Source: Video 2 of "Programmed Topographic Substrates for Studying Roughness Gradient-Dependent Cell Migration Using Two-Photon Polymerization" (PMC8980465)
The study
The authors make surfaces of programmed roughness by two-photon polymerization, copy them by nanoimprinting into stiff polypropylene films, and film how single MG63 human osteosarcoma cells behave on them. Films are coated with SiO2 and then fibronectin. Some substrates have uniform roughness (low or high), others a stepped roughness gradient.

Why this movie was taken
By file order and the text it should be the uniform high-roughness substrate (peak-to-valley roughness Rz about 1 µm in both x and y). The file has no descriptive caption and no label is visible in the two frames seen, so the substrate is not fully certain. Single panel, phase contrast, no fluorescent marker; contrast is low because the textured surface scatters light. Cells were seeded sparsely, left about 2 h to attach, then imaged at 37 °C every 10 min for 15–18 h. The interval between the movie's roughly 15 distinct frames is not stated; no clock or scale bar is visible.

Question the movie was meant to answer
How do the shape, position and direction of movement of an MG63 cell change over time on a uniformly rough surface?

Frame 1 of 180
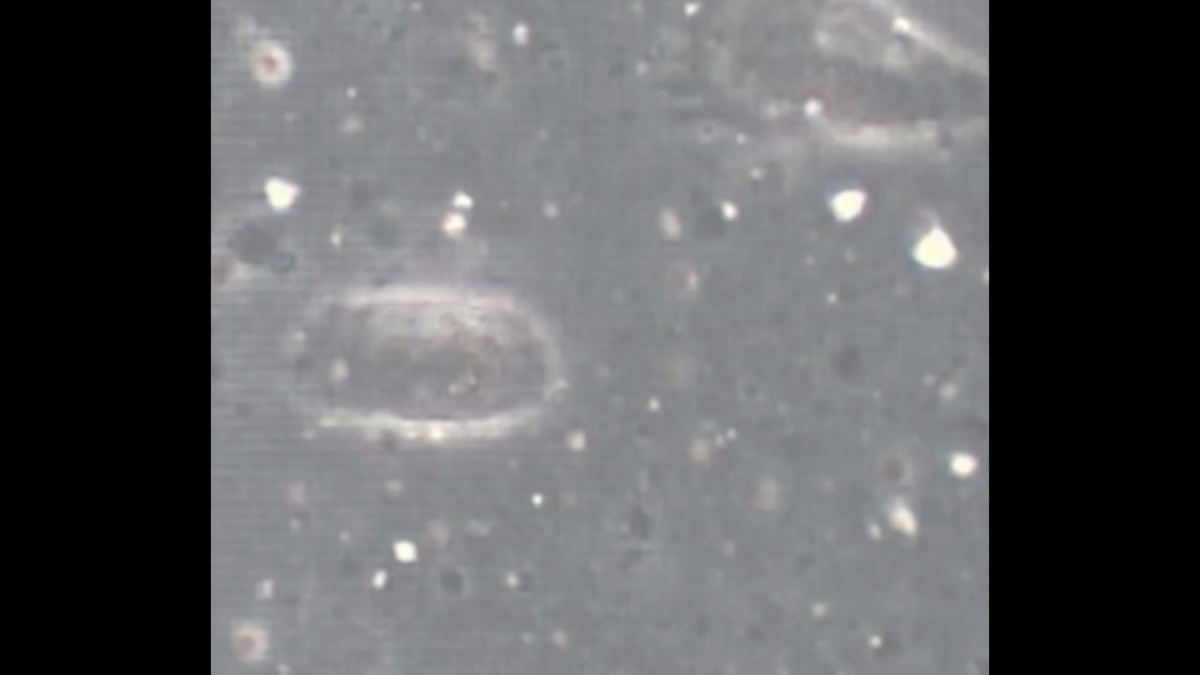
An MG63 osteosarcoma cell is sitting on fibronectin-coated, textured polypropylene, attached and moderately spread but not yet showing which way it will travel. Cells of this kind hold fibronectin through integrins, chiefly α5β1 and αv types. These cluster into focal adhesions coupled to actin, so polymerisation pushes a lamellipodium forward while myosin II contracts the body and retracts the rear. Micrometre-scale roughness can limit where adhesions form and grow, and the movie tests whether a surface that is rough, but equally so everywhere, gives the cell any lasting direction. With no gradient, I would expect polarity to arise from the cell itself and to turn over time.

The cell is now a smooth, blunt oval about twice as long as wide. Strong phase halos along its two long sides suggest thick, steep margins there, probably under actomyosin tension, whereas the fainter halos at both ends suggest thinner cytoplasm, probably where it could protrude. The end away from the neighbour is the more diffuse, but one frame cannot show that it leads. Granules, probably vesicles and organelles, cluster toward the other end; the nucleus is not clearly resolved. A second, broadly spread cell lies partly out of view, well separated, so contact is not shaping this cell yet.

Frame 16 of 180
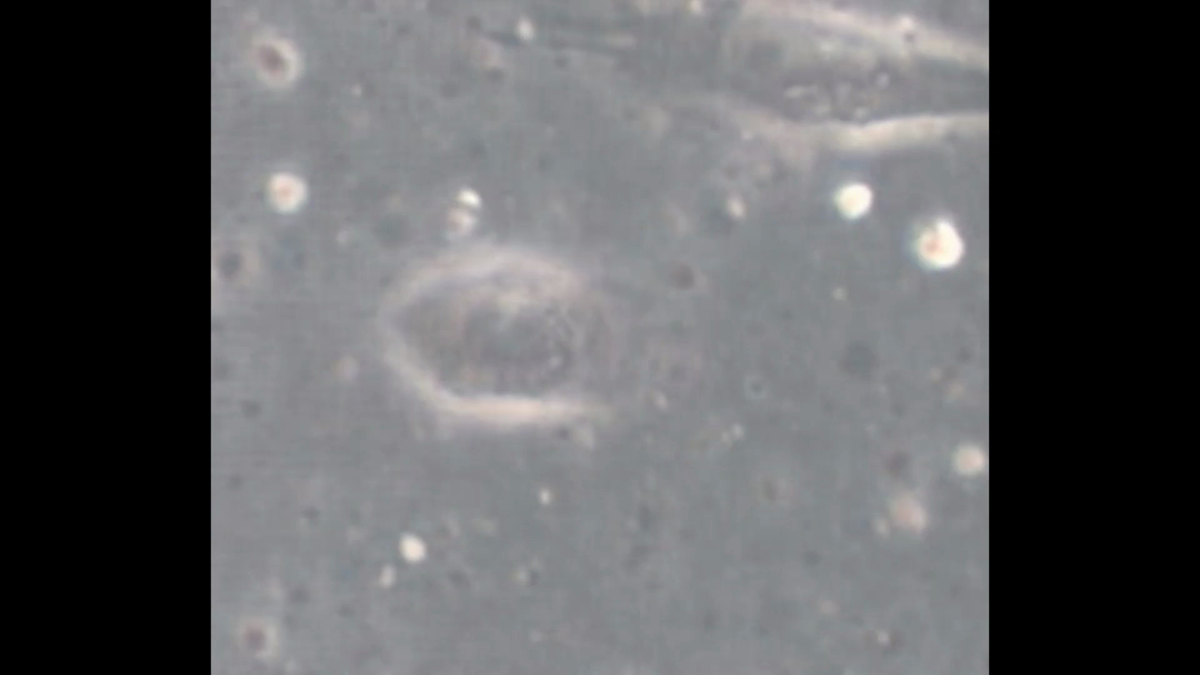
The MG63 cell has broken its symmetry and begun to migrate, with the end on the neighbour's side leading. Its trailing end has drawn in by about a third of the original cell length relative to particles on the substrate, so this is true displacement. That rear now tapers to a haloed point, as expected if myosin II contraction is releasing old adhesions. The opposite end has lost its halo and fades into the surface, probably as a thin lamella driven by actin polymerisation, although softer focus blurs its limit. The body is shorter and broader, with granules around a rounded central region, perhaps the nucleus. The end I singled out earlier as more diffuse has become the rear.

The neighbour has also remodelled, with fine dark streaks, possibly actin bundles or thin processes, beyond its body. No contact is visible, so polarity probably arose within the cell, although a cue from the neighbour remains possible.

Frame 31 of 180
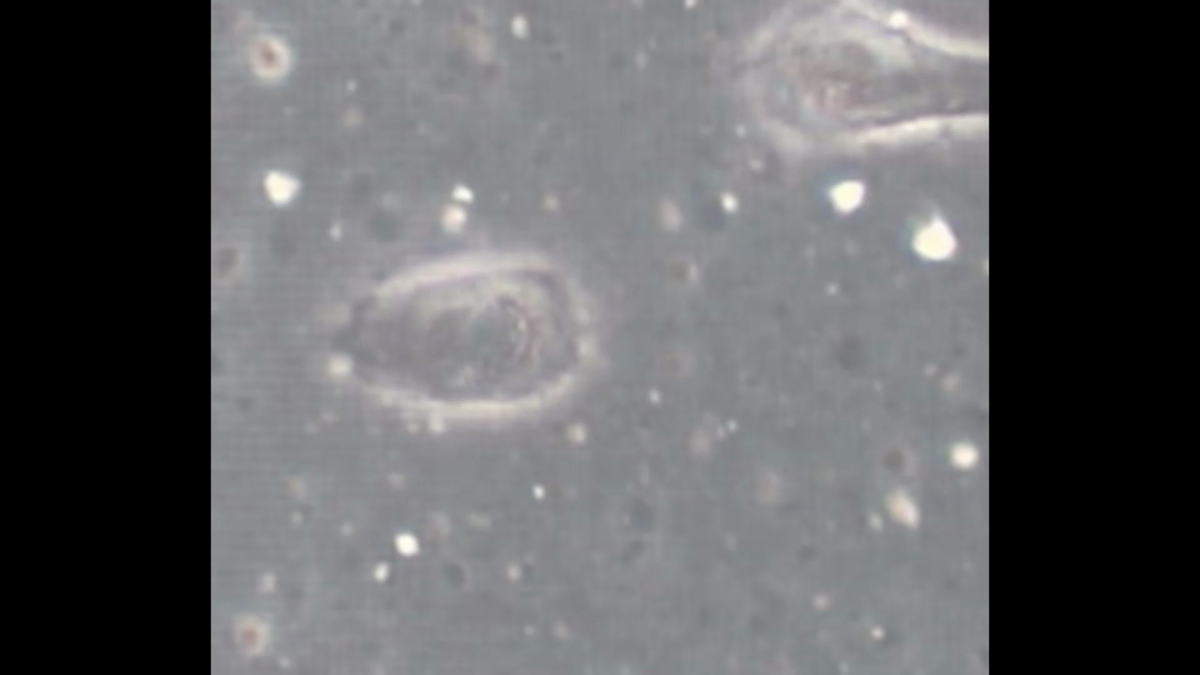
The MG63 cell has reversed its front, or is at least testing the opposite direction, so the migration I described earlier was not a lasting commitment. The end that had tapered into a rear now reaches outward again to a substrate particle it had pulled clear of. Its halo has opened and small dark irregularities mark the tip, as expected of a thin protrusion, perhaps ruffling. The end facing the neighbour has become blunt and haloed, so its lamella has probably retracted or thickened, though sharper focus exaggerates the new edge. The granules beside the rounded central region have slipped back by roughly a tenth of the cell length relative to substrate particles, so the contents have begun to follow the new front, less far than the margins.

Rac-driven actin assembly and Rho–myosin contraction have probably swapped ends, a turnover plausible on uniform roughness. The neighbour has also withdrawn its near end and lost its dark streaks, widening the gap. Contact therefore does not explain the reversal, although a shared disturbance or soluble cue cannot be excluded.

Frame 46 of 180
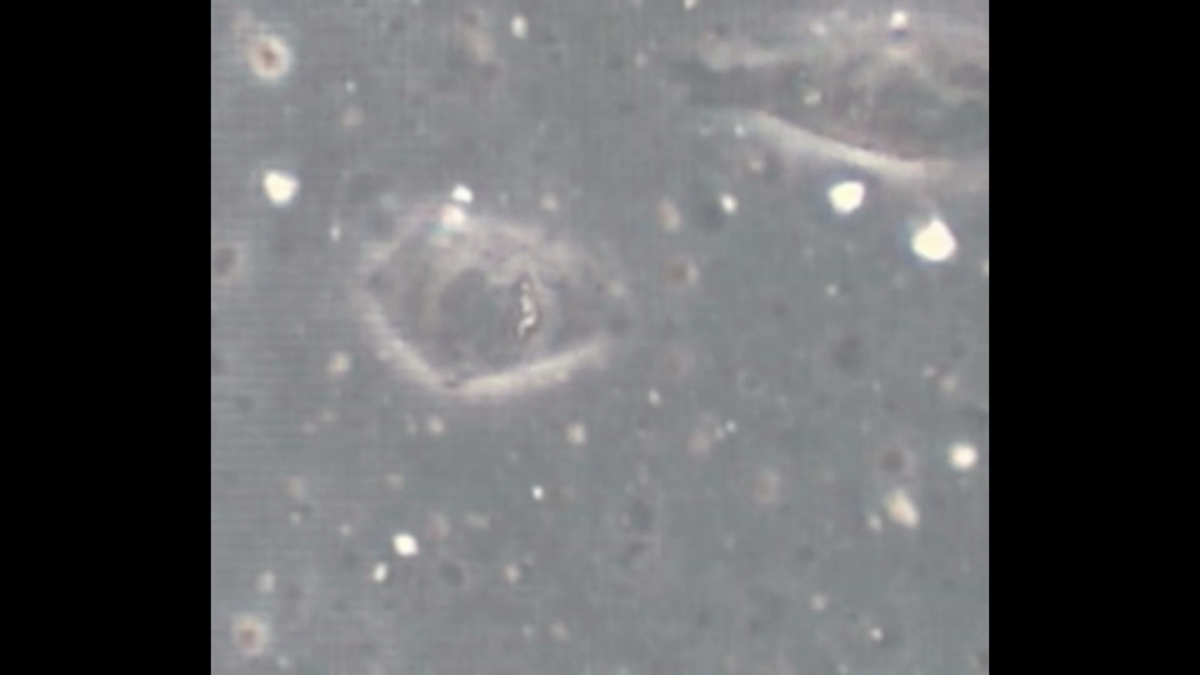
The MG63 cell has abandoned the reversal and is turning sideways, protruding from one of its former long flanks. That flank has lost its thick, haloed margin and spread out to a pair of substrate particles it had not reached before, probably as a broad, thin actin-driven lamella. The tip I suggested was testing a new direction has again pulled clear of its particle, so it was a short-lived probe. The end facing the neighbour has thinned and extended a little.

The opposite flank has drawn inward and stays haloed, now as two nearly straight edges meeting at a dark point. This suggests a tense actomyosin margin held at one spot; the dark point may be a mark on the surface rather than part of the cell. The rounded central region, probably the nucleus, has shifted toward the new front, so the body is moving too. Granules beside it form a sharper row on the neighbour's side, which does not match the new front.

The neighbour has spread back toward this cell, but they remain apart. Frequent turning without contact fits a surface that gives no lasting direction.

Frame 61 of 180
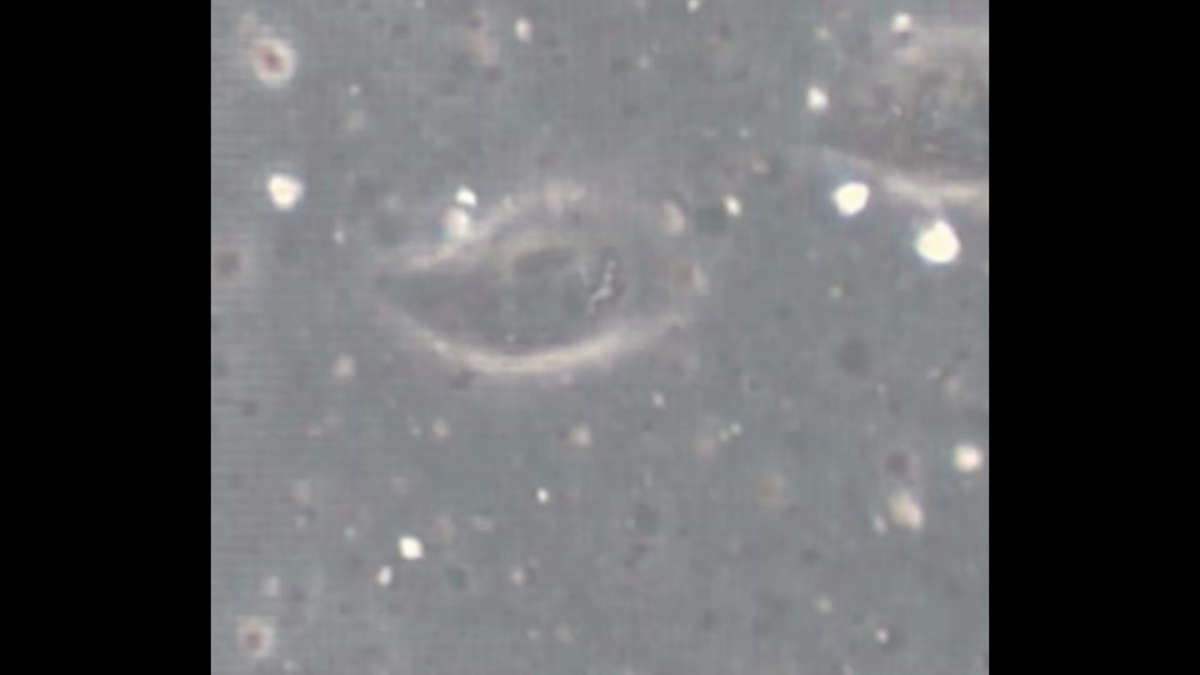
The MG63 cell has turned its sideways spreading into travel toward the neighbour's side, and this time the body follows. Granules and the central region, probably containing the nucleus, have moved somewhat more than a quarter of a cell length relative to substrate particles. The front fades out beside particles it had not reached before, probably as a thin actin-driven lamella. The opposite end has hardly moved and is drawn into a point, so the cell is longer and teardrop-shaped, as expected if rear adhesions hold while the front advances.

The flank lamella has withdrawn beside the particle pair but bulges closer to the front. The angular opposite margin has become a smooth, haloed arc, and its dark point now lies outside the cell, which confirms that it is a surface feature. The granule row lies on the side of this advance, but it also lay there while the cell briefly reached the other way, so it is not a reliable guide to direction. The neighbour has pulled back, exposing a particle, and no contact is visible.

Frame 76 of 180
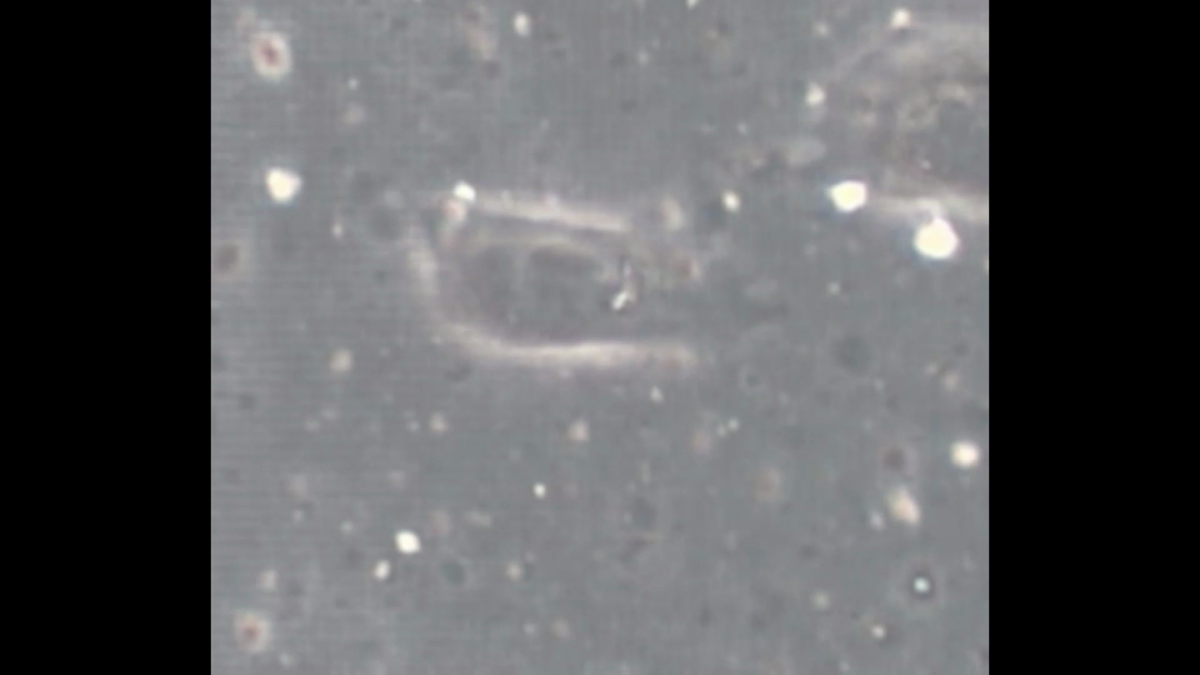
The MG63 cell has let go of its rear and is continuing toward the neighbour's side, completing the step it began by stretching. The pointed rear has drawn in by roughly a fifth of the earlier cell length and become blunt and haloed, probably as old adhesions detached and myosin II contracted. Granules and the dark central region have advanced only slightly relative to substrate particles, so most of this interval's change is rear retraction.

The flanks are now nearly straight and parallel, and lose their halos toward the front, consistent with tension along the sides and a thin lamella between them. Faint dark texture beyond the former front may be ruffling, but the leading limit is unclear. One corner of the blunt rear has regained the particle pair, possibly by local adhesion, while the flank's forward bulge has flattened.

The neighbour has withdrawn its tapered near margin and become more rounded there. No contact is visible, but this direction has now persisted longer than the brief reversal.

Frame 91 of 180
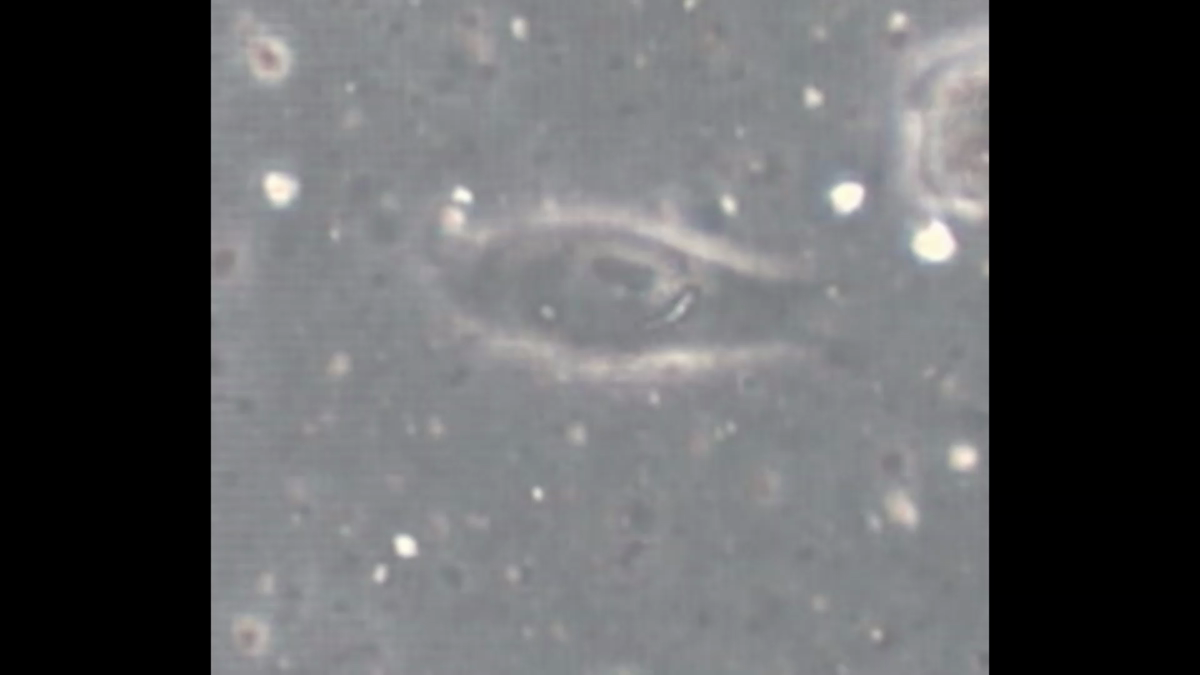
The MG63 cell has begun a second step toward the neighbour's side, with its front and body advancing while the rear lags. Its haloed flanks now run forward by more than a third of the previous visible length. Cytoplasm may partly have filled a lamella already in place, since the earlier limit was unclear. Granules and the dark central patch have moved roughly a fifth of that length past substrate particles, so this is real transport, probably by actomyosin pulling on newer front adhesions.

The rear has moved little, and one corner still lies beside the particle pair, perhaps held by lingering adhesions. Its thick halo has faded as that end thinned, probably stretched by the advancing front. The cell is now a long spindle, narrowing forward with an open, halo-free tip.

The neighbour has pulled back sharply and rounded into a thick, bright margin. Retraction or mitotic rounding could explain this, but most of it is out of view. No contact is visible, and direction has persisted, despite uniform roughness, through stretch, retraction and renewed stretch.

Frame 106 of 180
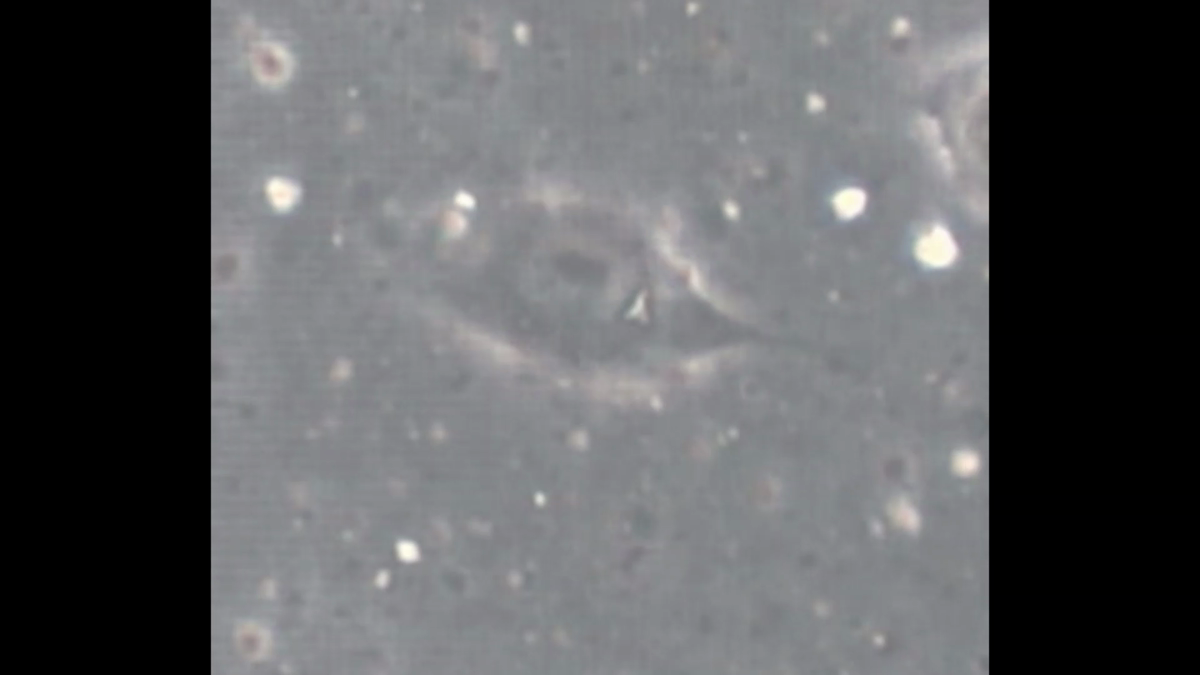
The MG63 cell has reversed again and its body moves back with it, ending the run toward the neighbour's side. The former front has collapsed from an open tip into a narrow wedge trailing a fine dark process. This is probably a tail or retraction fibre still held by old adhesions while myosin II pulls in the cytoplasm around it. The process runs to a dark patch on the surface that was there before the cell arrived, so it may be caught on that material. The opposite end has spread to and past the particle pair and lost its distinct halo, as expected of a thin, actin-driven lamella.

Granules and the dark central patch have moved back by roughly an eighth of the previous cell length relative to substrate particles, and the midbody has broadened. Part of this backward shift could be elastic recoil after the front lost its grip. The halo loss at this end, which I attributed to stretching, may instead have been early lamella formation.

The neighbour's near margin has lost part of its bright rim and withdrawn further, so contact cannot explain the switch. Polarity on this surface can persist through a whole step yet still flip.

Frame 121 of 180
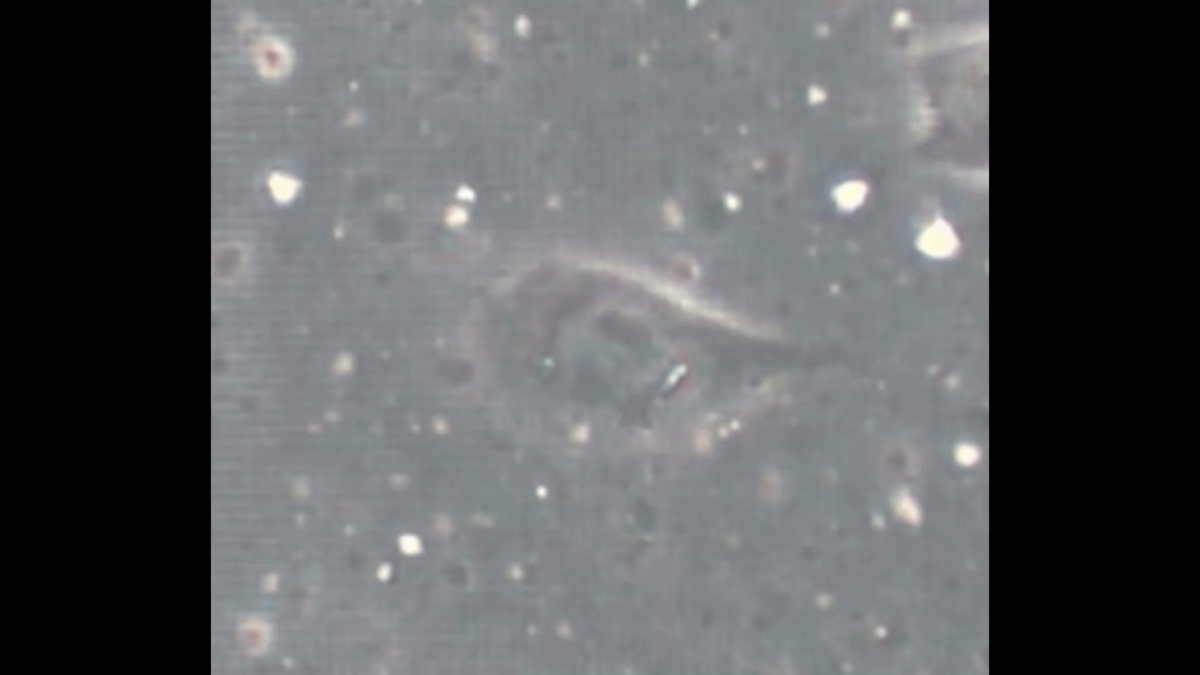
The MG63 cell has abandoned its latest reversal and moved obliquely, away from the particle pair and partly back toward its tail, carrying its contents with it. The dark central patch and the bright granule beside it have travelled together by roughly a quarter of the previous body length relative to substrate particles, so this is whole-body transport.

The leading flank has lost its halo and reached several particles that lay outside it, probably behind a broad, thin actin-driven lamella. The opposite flank has withdrawn across exposed substrate into one smooth, haloed arc, as expected of a contractile actomyosin rear. The end that had spread past the particle pair has also pulled clear, so that lamella was short-lived.

The tail still ends at the same dark surface patch but is thicker and straighter, supporting a persistent anchor around which the body has swung. That anchor could be an integrin adhesion to the film or a grip on material stuck there. The visible part of the neighbour has become flatter and more angular, which favours retraction and respreading over mitotic rounding. The cells remain apart, so this new axis again needs no contact cue.

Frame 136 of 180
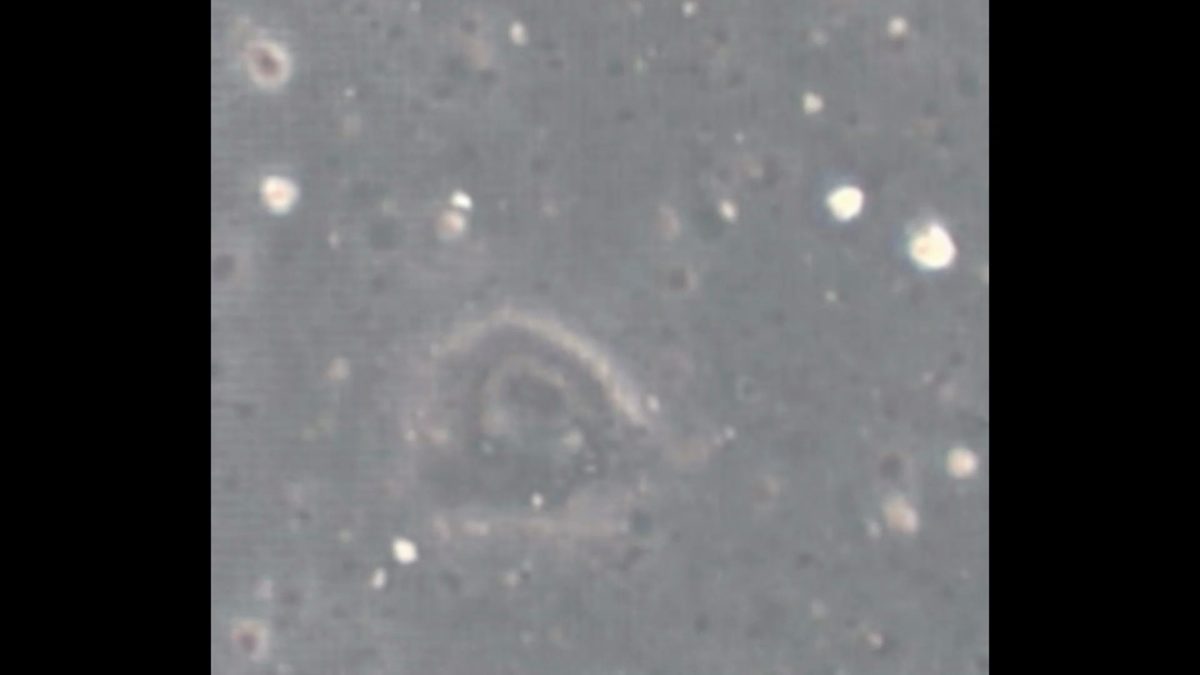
The MG63 cell has released its tail and turned again, its body swinging through about a right angle from its last heading, away from the former tail and the neighbour's side. The dark central patch has moved by more than a quarter of the previous cell length relative to substrate particles, so the whole body was carried. The fine process is gone and the dark surface patch at its end has gone with it, after staying in place since the start. The cell may therefore have torn loose or carried off material it was gripping rather than, or as well as, letting its integrins go, before myosin II drew the cytoplasm in.

The cell is now a compact fan. Its rear is a smooth, haloed arc that has cleared more of the strip below the particle pair, probably contractile actomyosin, while the broad opposite side has spread over a particle that lay well ahead of it, as expected of an actin-driven lamella. The central patch, perhaps the nucleus, lies nearer the rear. The bright granule I tracked is no longer distinct, though softer focus may hide it.

The neighbour has left the view, so contact did not sustain this movement.

